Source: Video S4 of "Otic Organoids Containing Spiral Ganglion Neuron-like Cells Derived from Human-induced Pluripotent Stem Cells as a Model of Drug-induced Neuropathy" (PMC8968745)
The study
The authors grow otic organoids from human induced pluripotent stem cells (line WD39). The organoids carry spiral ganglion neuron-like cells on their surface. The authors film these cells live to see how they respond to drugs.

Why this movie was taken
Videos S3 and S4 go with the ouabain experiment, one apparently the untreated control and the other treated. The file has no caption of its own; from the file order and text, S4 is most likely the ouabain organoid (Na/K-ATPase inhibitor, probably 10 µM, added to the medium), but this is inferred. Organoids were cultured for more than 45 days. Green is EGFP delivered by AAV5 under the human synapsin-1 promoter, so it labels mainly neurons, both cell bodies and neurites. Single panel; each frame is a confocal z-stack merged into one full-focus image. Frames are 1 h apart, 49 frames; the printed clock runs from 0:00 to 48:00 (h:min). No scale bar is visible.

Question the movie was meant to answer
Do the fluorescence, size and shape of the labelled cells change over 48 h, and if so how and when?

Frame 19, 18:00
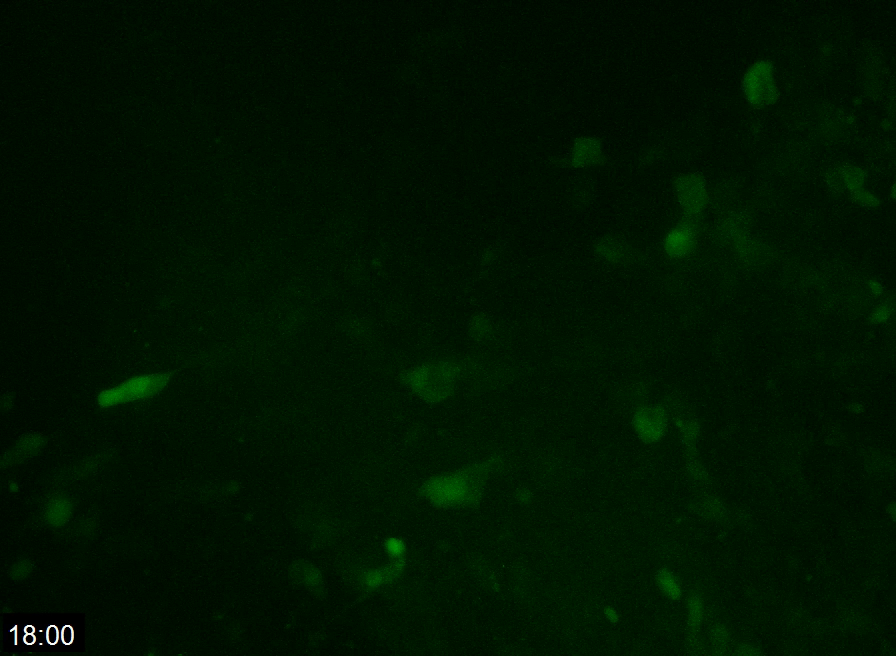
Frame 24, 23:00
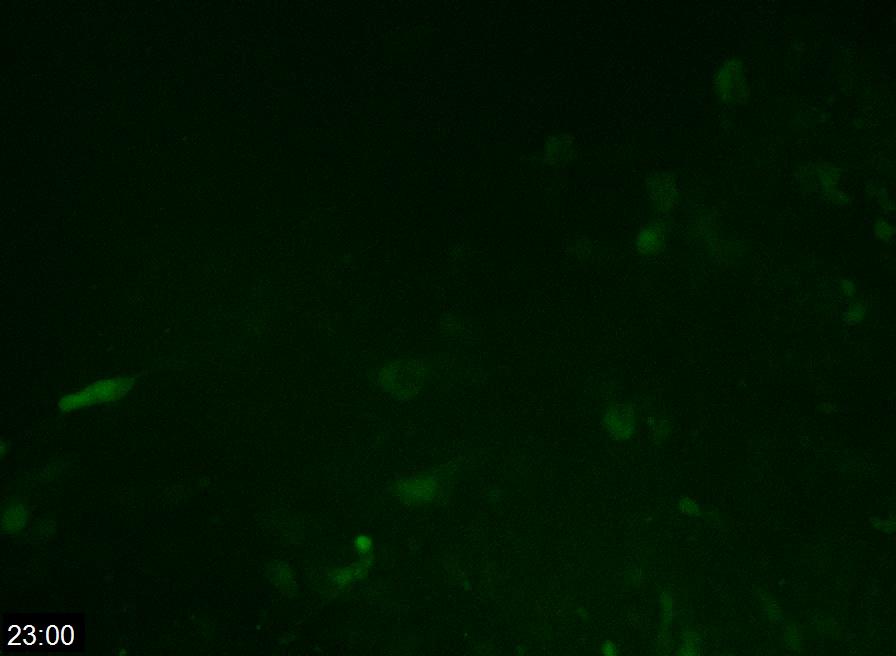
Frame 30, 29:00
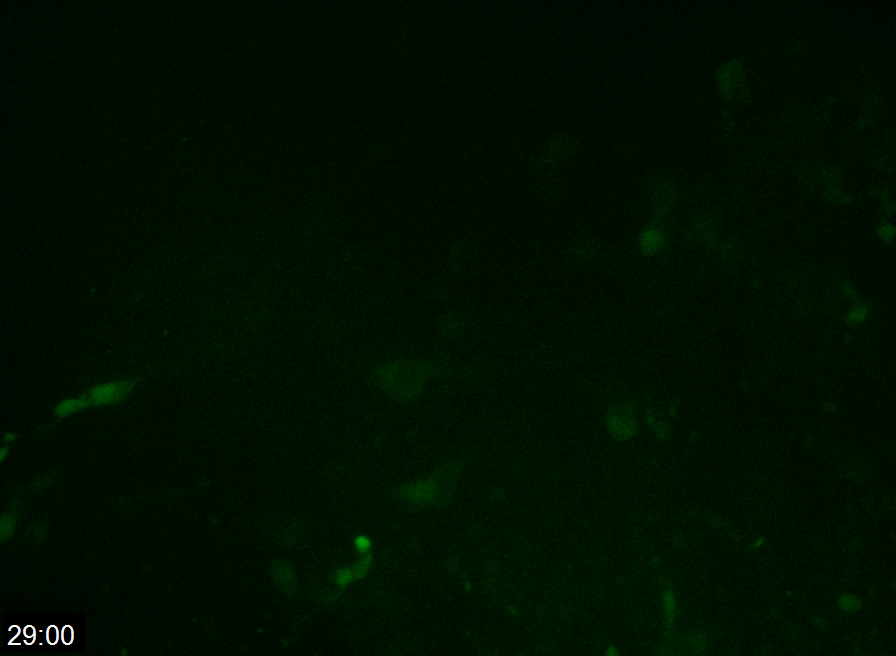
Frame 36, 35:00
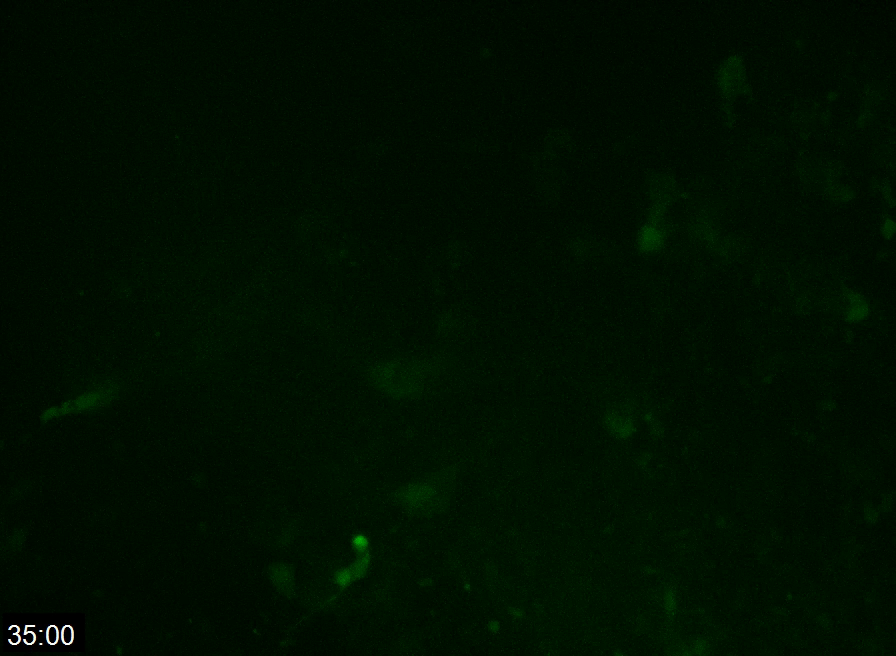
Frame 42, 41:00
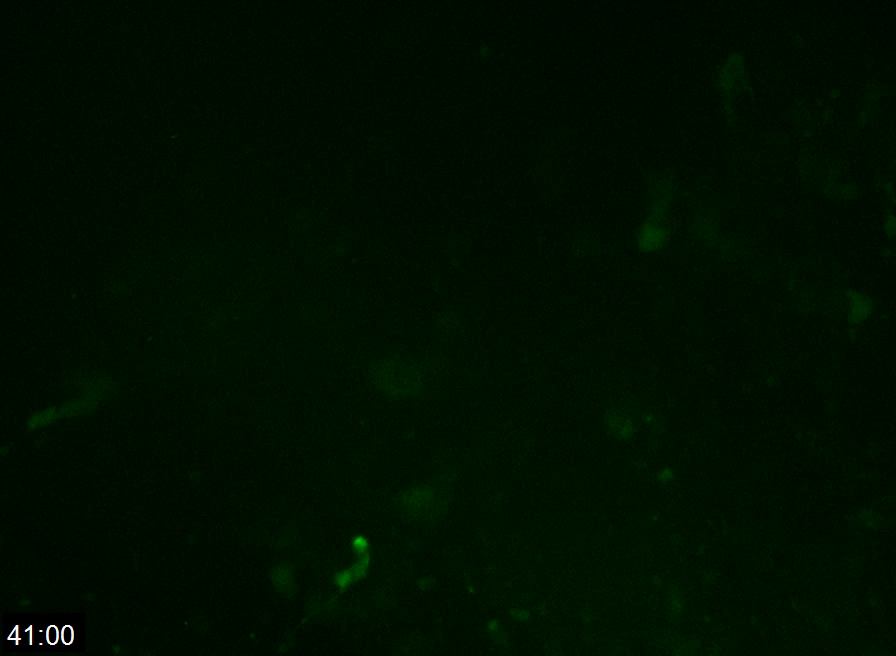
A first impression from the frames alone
A bright, ragged body with a faint thread lies in line with the bipolar neuron's outer end just before that neuron beads and fades. The notes do not describe this. From about 28:00 to 32:00 a compact, irregular EGFP-bright body stands at the margin. At about 29:00-31:00 a faint, broken thread runs between it and the bipolar neuron's knob, where the original process was lost by about 6:00. The body dims by 34:00 and is not seen at 35:00, the same hours in which the bipolar neuron fades and beads. It is brighter than the dim elongated neurons that left the margin there earlier. It could be a regrown or re-exposed neurite with a swollen end, a neighbouring neuron condensing and fragmenting, or a motile cell touching an injured one. If there is contact, the neck thinning at 29:00 could reflect pulling or cell-to-cell injury rather than a purely internal collapse. The timing overlap is one case and may be chance.

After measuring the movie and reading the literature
Beading neuron beside a neighbour leaving the picture
In one organoid treated with ouabain, which blocks the cell's sodium pump, a fine beaded thread becomes visible on one dying neuron at 28 hours; the bright body it points towards traces back to a neighbouring cell cut off by the picture's edge, and most of its disappearance is that cell sliding out of view.

What could not be tested comes first: there are no z-stacks or markers, the body is cropped by the picture, and everything rests on one neuron and one edge body in one ouabain movie. A general flare-before-fading of ouabain-injured cells was tested and not found (0 of 22 interior objects).

The thread and bright body are real, but the first reader's account of the body is shaped by the frame. The body sits on the left image boundary. Between 22 and 23 h the whole field jumps 28-30 pixels left. The dim neuron standing there at 22 h, moved 30 pixels, predicts the spot left at the edge at 23 h with correlation 0.98 and gain 0.99. That spot is present in every frame until it brightens at 28 h and gains an upper lobe at 29 h. The body therefore traces back to a neuron already present, the first reader's own refutation test. Its loss is also mostly geometric: from 31 to 34 h it slides rigidly with the tissue at gains of 1.11 to 0.86, and only the last hour may show true dimming.

The thread is the sounder part. Its contrast jumps to 6.2 grey levels at 28 h, holds to 33 h and decays by 39 h, while whole-field sharpness is unchanged. A weaker signal of 2.3-3.6 at 13-16 h warns that it may not be new. It leaves the underside of the knob and ends in a bead that outlasts the body. Between bead and body little signal is found, though 2 of 9 frames reach about three times flank spread, so a very faint link is not excluded. The neck thins from 13 pixels at 25 h to 8 at 27 h, before thread and lobe, with little change in cell length. Pulling or contact injury is not needed.

In control S3, 2 of 2 measured neurites also become visible late, so drug dependence is doubtful. Rise-and-fall objects are commonest under cisplatin, 5 of 24, against 1 of 39 and 2 of 47 in controls.

The source paper plots this neuron as ouabain Cell 1 and reports swelling, fading and death, with neurite fragmentation measured for cisplatin. Fig. S7 is too coarse to show the event. Ouabain fragmentation of spiral ganglion neurons is published.

Conclusion: the body is a neighbour's edge leaving view; the thread is probably the bipolar cell's own remnant beading. That the two cells die independently is inferred at about 60%. New in print is only the hourly order in one cell.

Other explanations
Upper lobe as a distal swelling of the bipolar cell's own process (about 20%): for, alignment of thread, bead and lobe and weak gap signal in 2 of 9 frames; against, gap of about 25 px with little signal and the lobe merges with the neighbour within an hour.
Lobe as neighbouring material moving into focus or view (about 15%): for, full-focus composites; against, tissue moves left, out of view, not in.
Contact injury or pulling by a motile cell (about 3%): for, neck narrows fastest (11 to 5 px) at 26-28 h, close to the thread's onset; against, thinning starts before thread and lobe, length changes by about 5%, and the body moves only with the tissue from 31 to 34 h.
Thread as focus or haze artefact (about 20%): for, abrupt onset, composite images, falling haze, and late neurites in undrugged S3; against, normalised whole-field sharpness is unchanged (0.119 at 27 h, 0.126 at 28 h, range 0.113-0.126 over 23-34 h) and absolute contrast rises about threefold for 6 h. A local plane change is not excluded.
Regrowth of the thread (about 5%): not excluded, but it appears within one hourly step and then beads and fades.
Percentages apply to separate parts and do not add up.

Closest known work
Nearest: PMC8968745 (opened, source). Same: this very neuron swelling, narrowing and fading, and neurites breaking at points under cisplatin. Differs: no mention of a thread under ouabain or of the edge body.
PMC3818842 (opened, passages): ouabain causes condensation or fragmentation of rat spiral ganglion neurons (22% condensed after 50 uM for 24 h) and loss of nerve fibres. Same drug and cell class; differs in fixed rat explants, higher doses, no time-lapse of single cells.
PMC10329692 (opened, passages): time-lapse of neuronal lines with shrinkage, neurite retraction and blebbing, regrowth after toxin removal. Different cells and toxin.
PMC3674721 (not opened, search abstract only): beaded neurites as a degeneration sign in SH-SY5Y cells.
Left as new: only the hourly order in one ouabain-treated human cell, neck thinning then a transient beaded thread.

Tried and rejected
A line profile from the leftmost knob tip missed a thread plain to the eye, failed as a positive control and was replaced by a line anchored under the knob. Template tracking in a check locked onto the wrong object and was discarded. A row scan of the comma-shaped cell's thread was too noisy to time it; pictures show that thread at 7-13 h, weak at 19-23 h, clear at 29-48 h. The idea that dying cells flare before fading under ouabain was tested by census and came out at 0 of 22; that census uses nearest-peak tracking, excludes the image border and gives 1 of 39 and 2 of 47 in controls, so it is coarse; 2 of 22 in S4 did brighten at least 1.5 times without falling. My earlier use of one S6 cell as support for the ouabain reading is withdrawn as drug-matched evidence. Literature searches for live beading or fluorescence flare gave no close match.

